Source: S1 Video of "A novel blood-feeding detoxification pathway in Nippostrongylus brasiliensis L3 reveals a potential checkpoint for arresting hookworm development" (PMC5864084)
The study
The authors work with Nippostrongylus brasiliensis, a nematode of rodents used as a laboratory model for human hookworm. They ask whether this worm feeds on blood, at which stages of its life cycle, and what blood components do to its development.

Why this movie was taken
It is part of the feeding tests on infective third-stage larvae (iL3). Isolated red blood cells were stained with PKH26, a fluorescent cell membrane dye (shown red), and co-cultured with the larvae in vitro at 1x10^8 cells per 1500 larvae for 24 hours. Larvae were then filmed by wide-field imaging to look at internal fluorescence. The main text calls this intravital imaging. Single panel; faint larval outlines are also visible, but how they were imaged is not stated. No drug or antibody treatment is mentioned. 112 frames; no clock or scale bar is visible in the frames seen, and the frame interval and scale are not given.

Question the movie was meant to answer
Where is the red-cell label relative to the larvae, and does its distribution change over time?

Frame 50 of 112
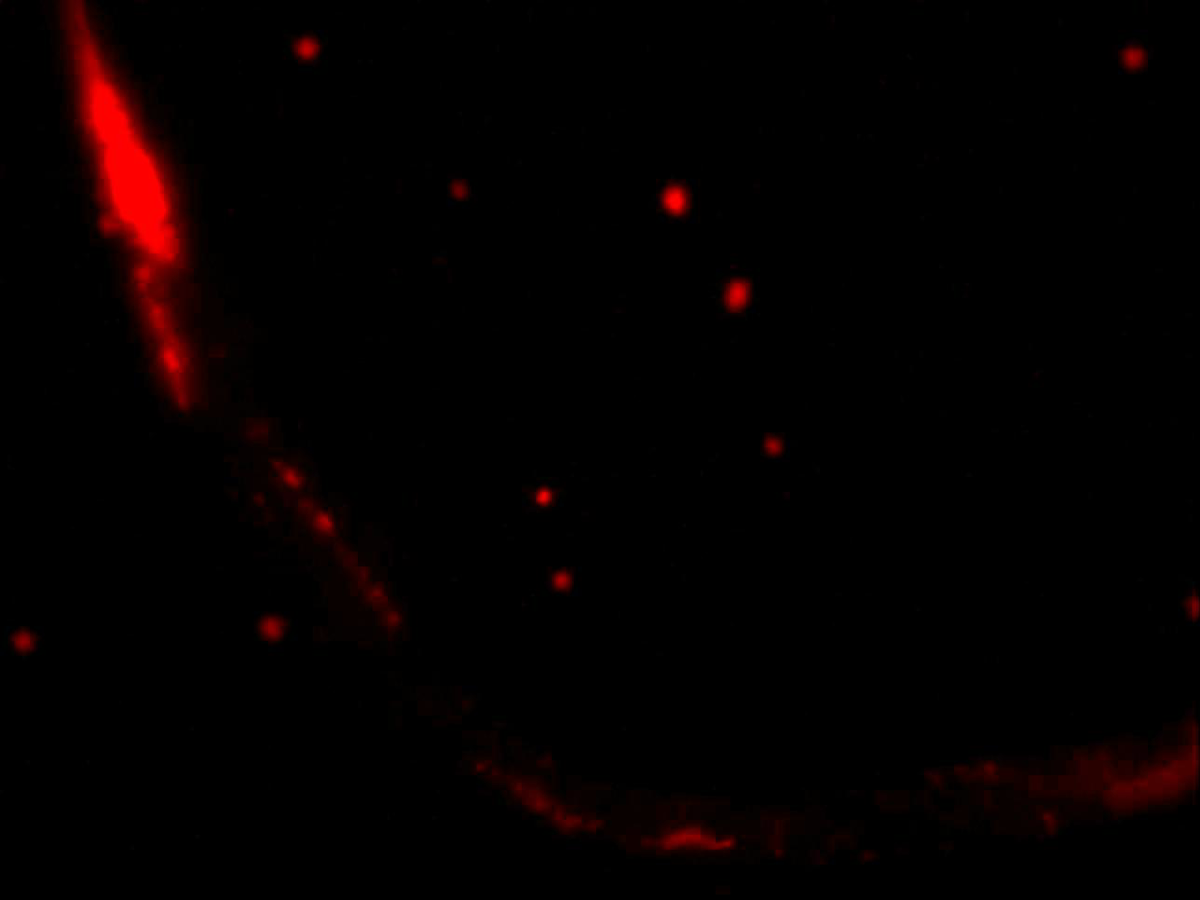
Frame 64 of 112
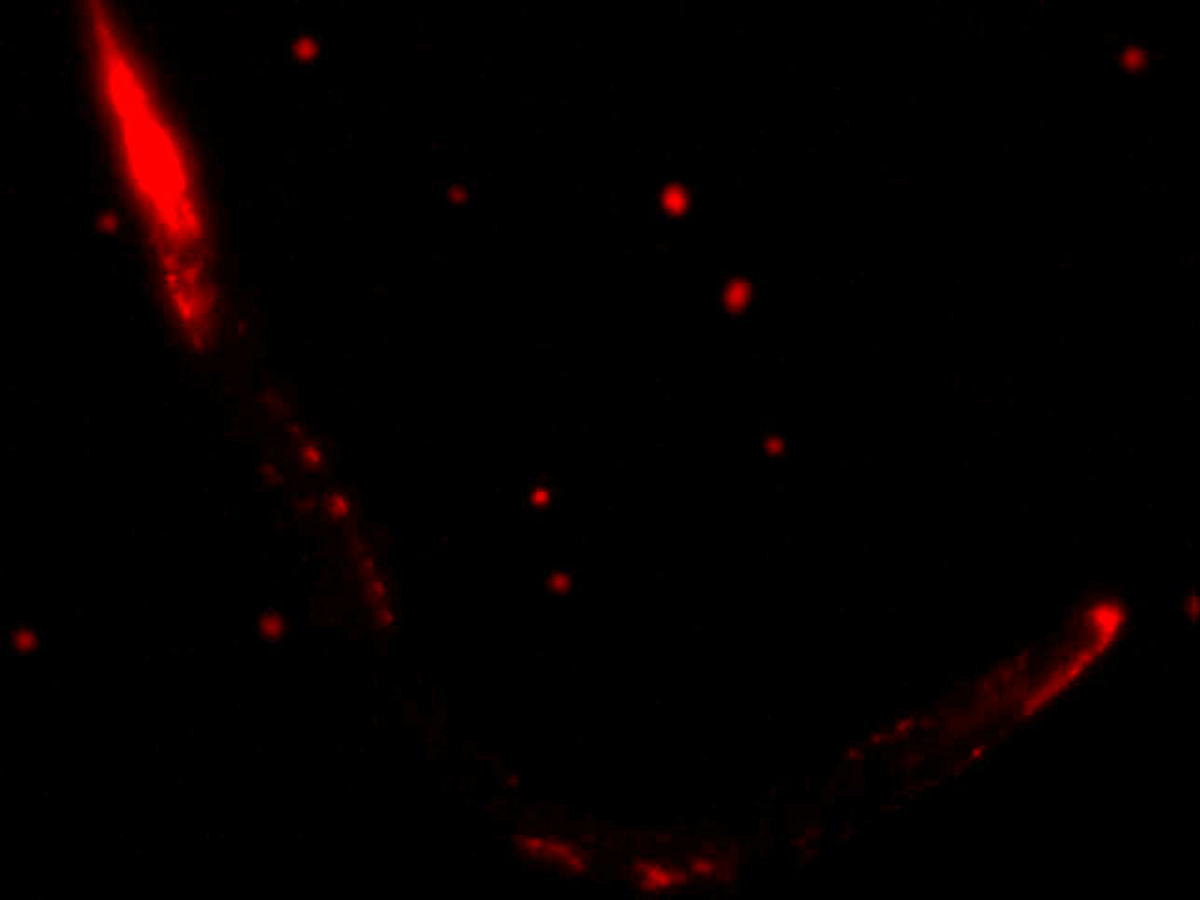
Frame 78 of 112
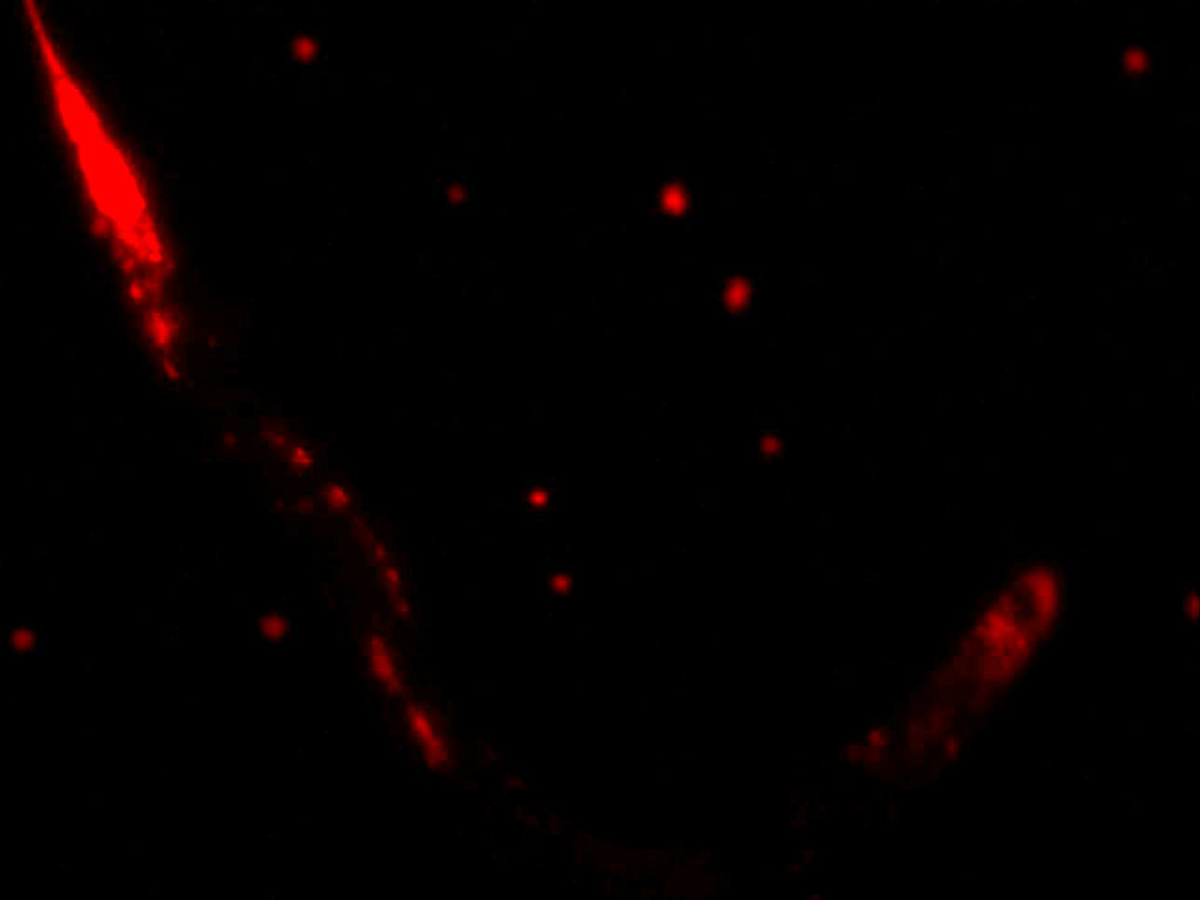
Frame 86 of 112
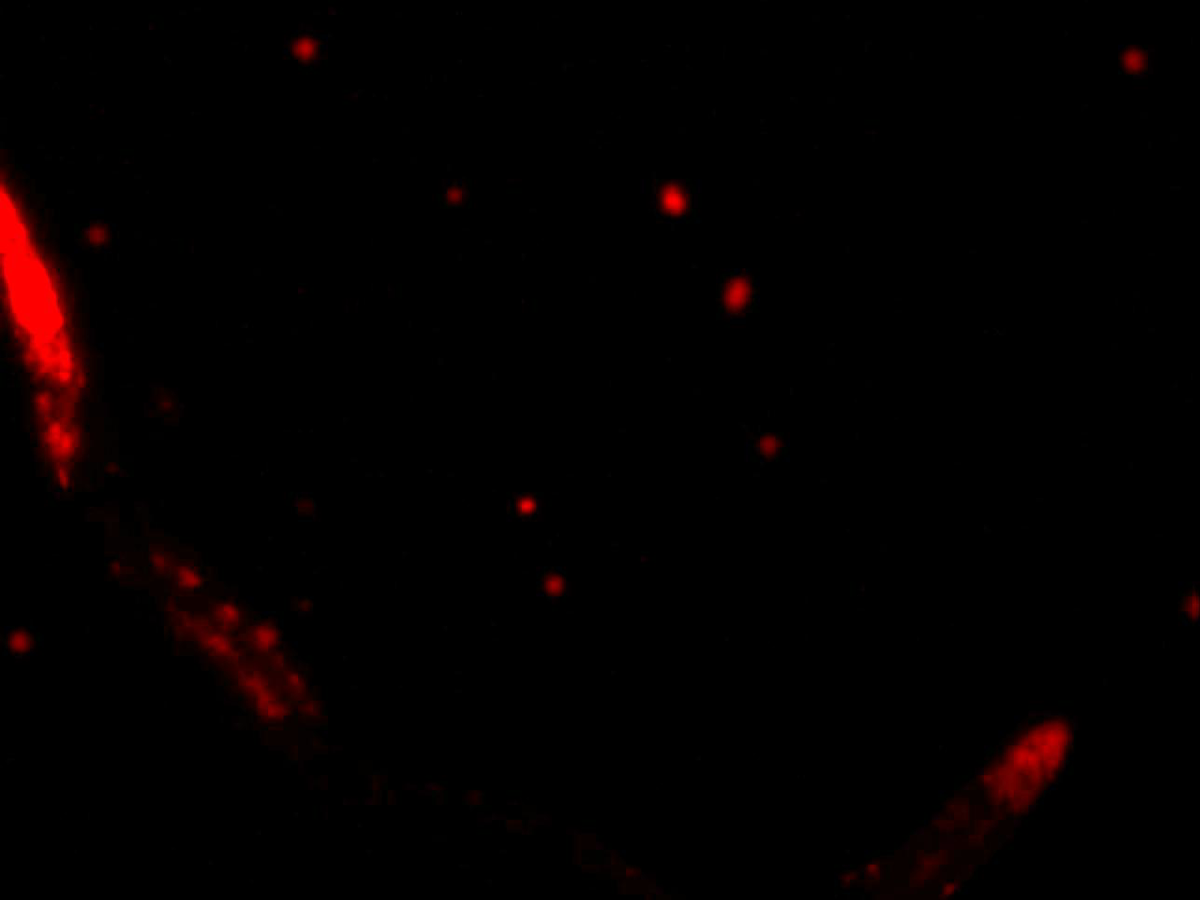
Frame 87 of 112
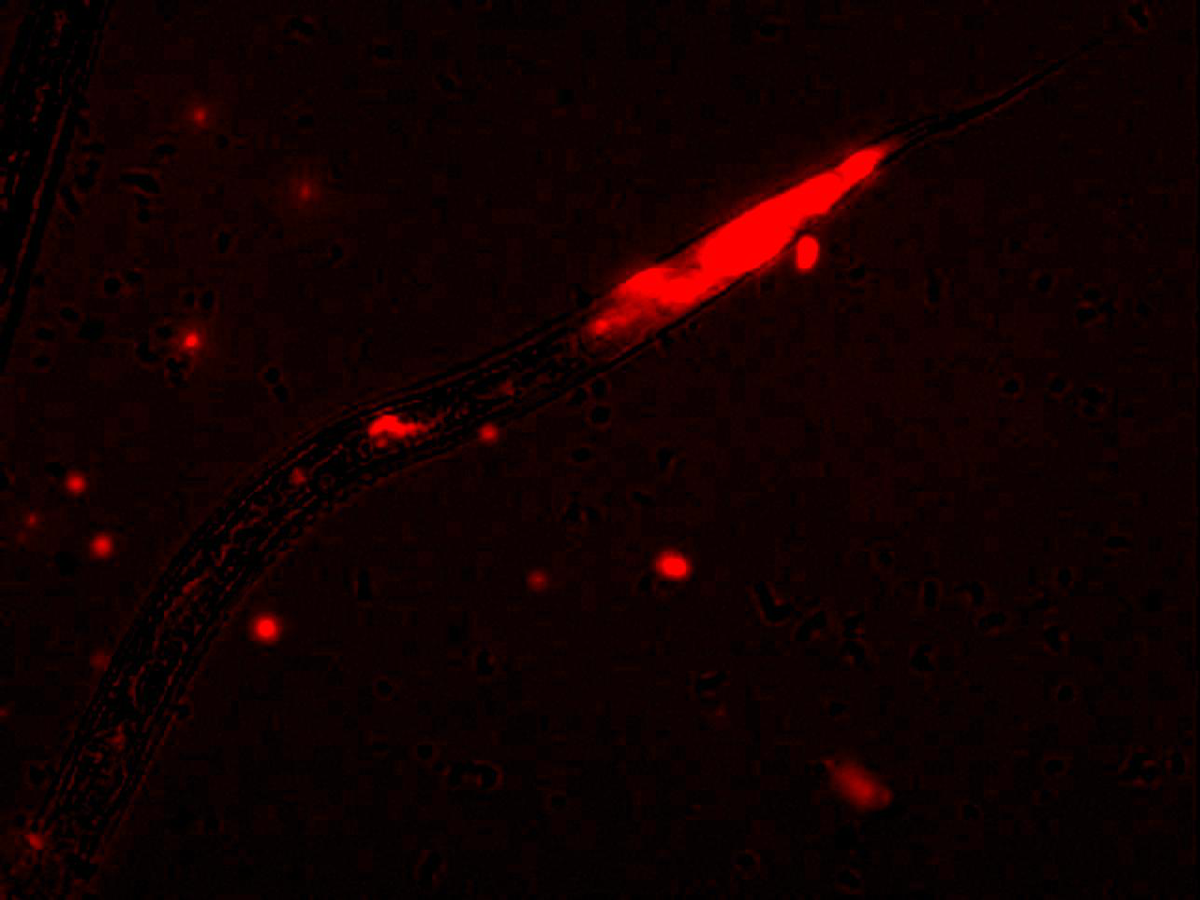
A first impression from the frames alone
Labelled packets jump several body widths in a few frames, as the blunt tip swings inward. Seen: the streaks sit deep in the bend at frame 67 and close to the beads at frame 73, while bead-to-mass spacing hardly changes. The blunt tip swings inward over the same frames. Inference: whole-body sliding or stretching cannot give this local displacement, so soft contents in a continuous channel fit best. The cause could be passive squeezing by bending, or a dedicated gut-clearing contraction. Slip between a sheath and the body is a further alternative.

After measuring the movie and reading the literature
Swallowed red-cell packets shoot tailward inside a larva
In one hookworm-like larva, two packets of swallowed red-cell dye sit still, then slide together about two and a half body widths toward the tail within three frames while nearby landmarks stay put; this is the gut bolus movement the authors made the video to show, and its cause is untested.

What moved the packets cannot be tested with this movie: there is no clock, no depth information, no paralysed control and no visible contraction.

The movement itself is real. Larvae were fed red cells with dyed membranes, so bright material inside them should be swallowed blood. In the second larva most of it lies in a mass toward the tail, with a row of dim beads and two brighter packets further forward. I straightened each frame along the body and aligned it on the beads. The packets held nearly still from frame 58 to 69. By frame 72 both had slid about 200 pixels tailward, roughly two and a half body widths by eye, keeping their spacing. They paused, slipped back slightly, stepped again and crept into overlap with the bead row. Straight-line distances agree while the bead row kept its length. Light left the old site and appeared at the new one with the total changed by 3%. There is no sign of a splice.

The fast jump was seen in one of three larvae. Tailward relocation was seen in all three, but it is well measured only in the second. In the third, a clump broke up and shifted toward the mass over frames 105-112. In the first, hand-traced midlines put the streak nearer the tail mass in later frames.

This rules out whole-body sliding or stretching in the second larva. Loose contents in the gut lumen fit best. That is an inference, supported by the paper's stills.

The evidence on cause is divided. A sharp neck bend doubled, from 32 to 63 degrees, just as the burst began, and persisted. That favours squeezing by bending. Yet the two largest shifts came with little change in overall bend, the packets paused while the neck stayed bent, and no frame-by-frame relation reached significance at any lag tried. With one main burst, neither bending nor an active gut-clearing contraction can be preferred.

The finding is not new. The source paper names this video 'Red blood cell bolus movement in Nb intestine' and relies elsewhere on larvae emptying their guts. The nearest other paper opened, PMC9492717, describes tailward surges in C. elegans during defecation and redistribution by body bending. What remains is the hold-and-burst timing in one larva, which I did not find plotted. Timed recordings with visible outlines, with and without paralysis, would decide the cause.

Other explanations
1. Whole-body sliding, stretch or shortening: rejected (0.02); bead span changes by at most 2 px over 67-73 and the haze stays.
2. Foreshortening or focus: unlikely (0.03); one gap would have to shorten by 60% with beads and total signal unchanged. The tip does defocus from frame 70, so the shorter tip path (1462->1414 px) is not evidence of contraction.
3. Splice or unequal frame interval: would alter speed, not displacement (0.05).
4. Sheath-body slip or a surface clump: not directly excluded without depth (0.05). Against it, two packets keep spacing while stepping along the body and then overlap the bead row, but overlap in projection is not proof of joining.
5. Body-cavity flow rather than lumen: unlikely (0.03), since label was given on cells to be swallowed.
6. Bending versus a dedicated gut-clearing contraction: unresolved, about even.

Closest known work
PMC5864084 (source, opened by passages): same movie and same claim of bolus movement in the intestine. Left over: step size, pauses and relation to bending.
PMC9492717 (opened by passages): nearest other paper. In C. elegans the defecation motor program lasts about 5 s and repeats every 45 s; posterior contraction drives headward flow, then anterior body-wall contraction drives tailward flow. A figure legend also says body bending redistributes contents. Same: tailward surges of gut contents, and both candidate causes. Different: species and stage; here no cycle, no fast preceding headward surge and no expulsion was seen.
PMC4657007 and PMC5736584 (search results only, a check, not opened): defecation coupled to locomotion in C. elegans; defecation rhythm in Heterorhabditis megidis.

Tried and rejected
- My first draft leaned to active propulsion largely uncoupled from bending. Local bend tracing shows a sustained neck bend starting with the burst, so that lean was withdrawn.
- Larva 2 alignment at frames 84-86 failed; merging there is visual only.
- Automatic head width (36-45 px) measures the bright core, not the body; not used.
- Larva 1 straight-line distances (160-255 px) were confounded by bending, so midlines were hand-traced on nine frames. Total length varied 672-747 px, so only the fractional shift is claimed. It rose again slightly, 0.61->0.67, over frames 32-39, and frame 16 (0.78) moved headward first.
- Larva 3: before frame 105 the centroid wanders 500-556 px and the far end 588-654 px, partly because cells outside the body enter the measurement. Signal beyond the mass front is not steady (about 1870-2520). The 105-112 shift is therefore moderate evidence.
- Further literature searches gave nothing closer.

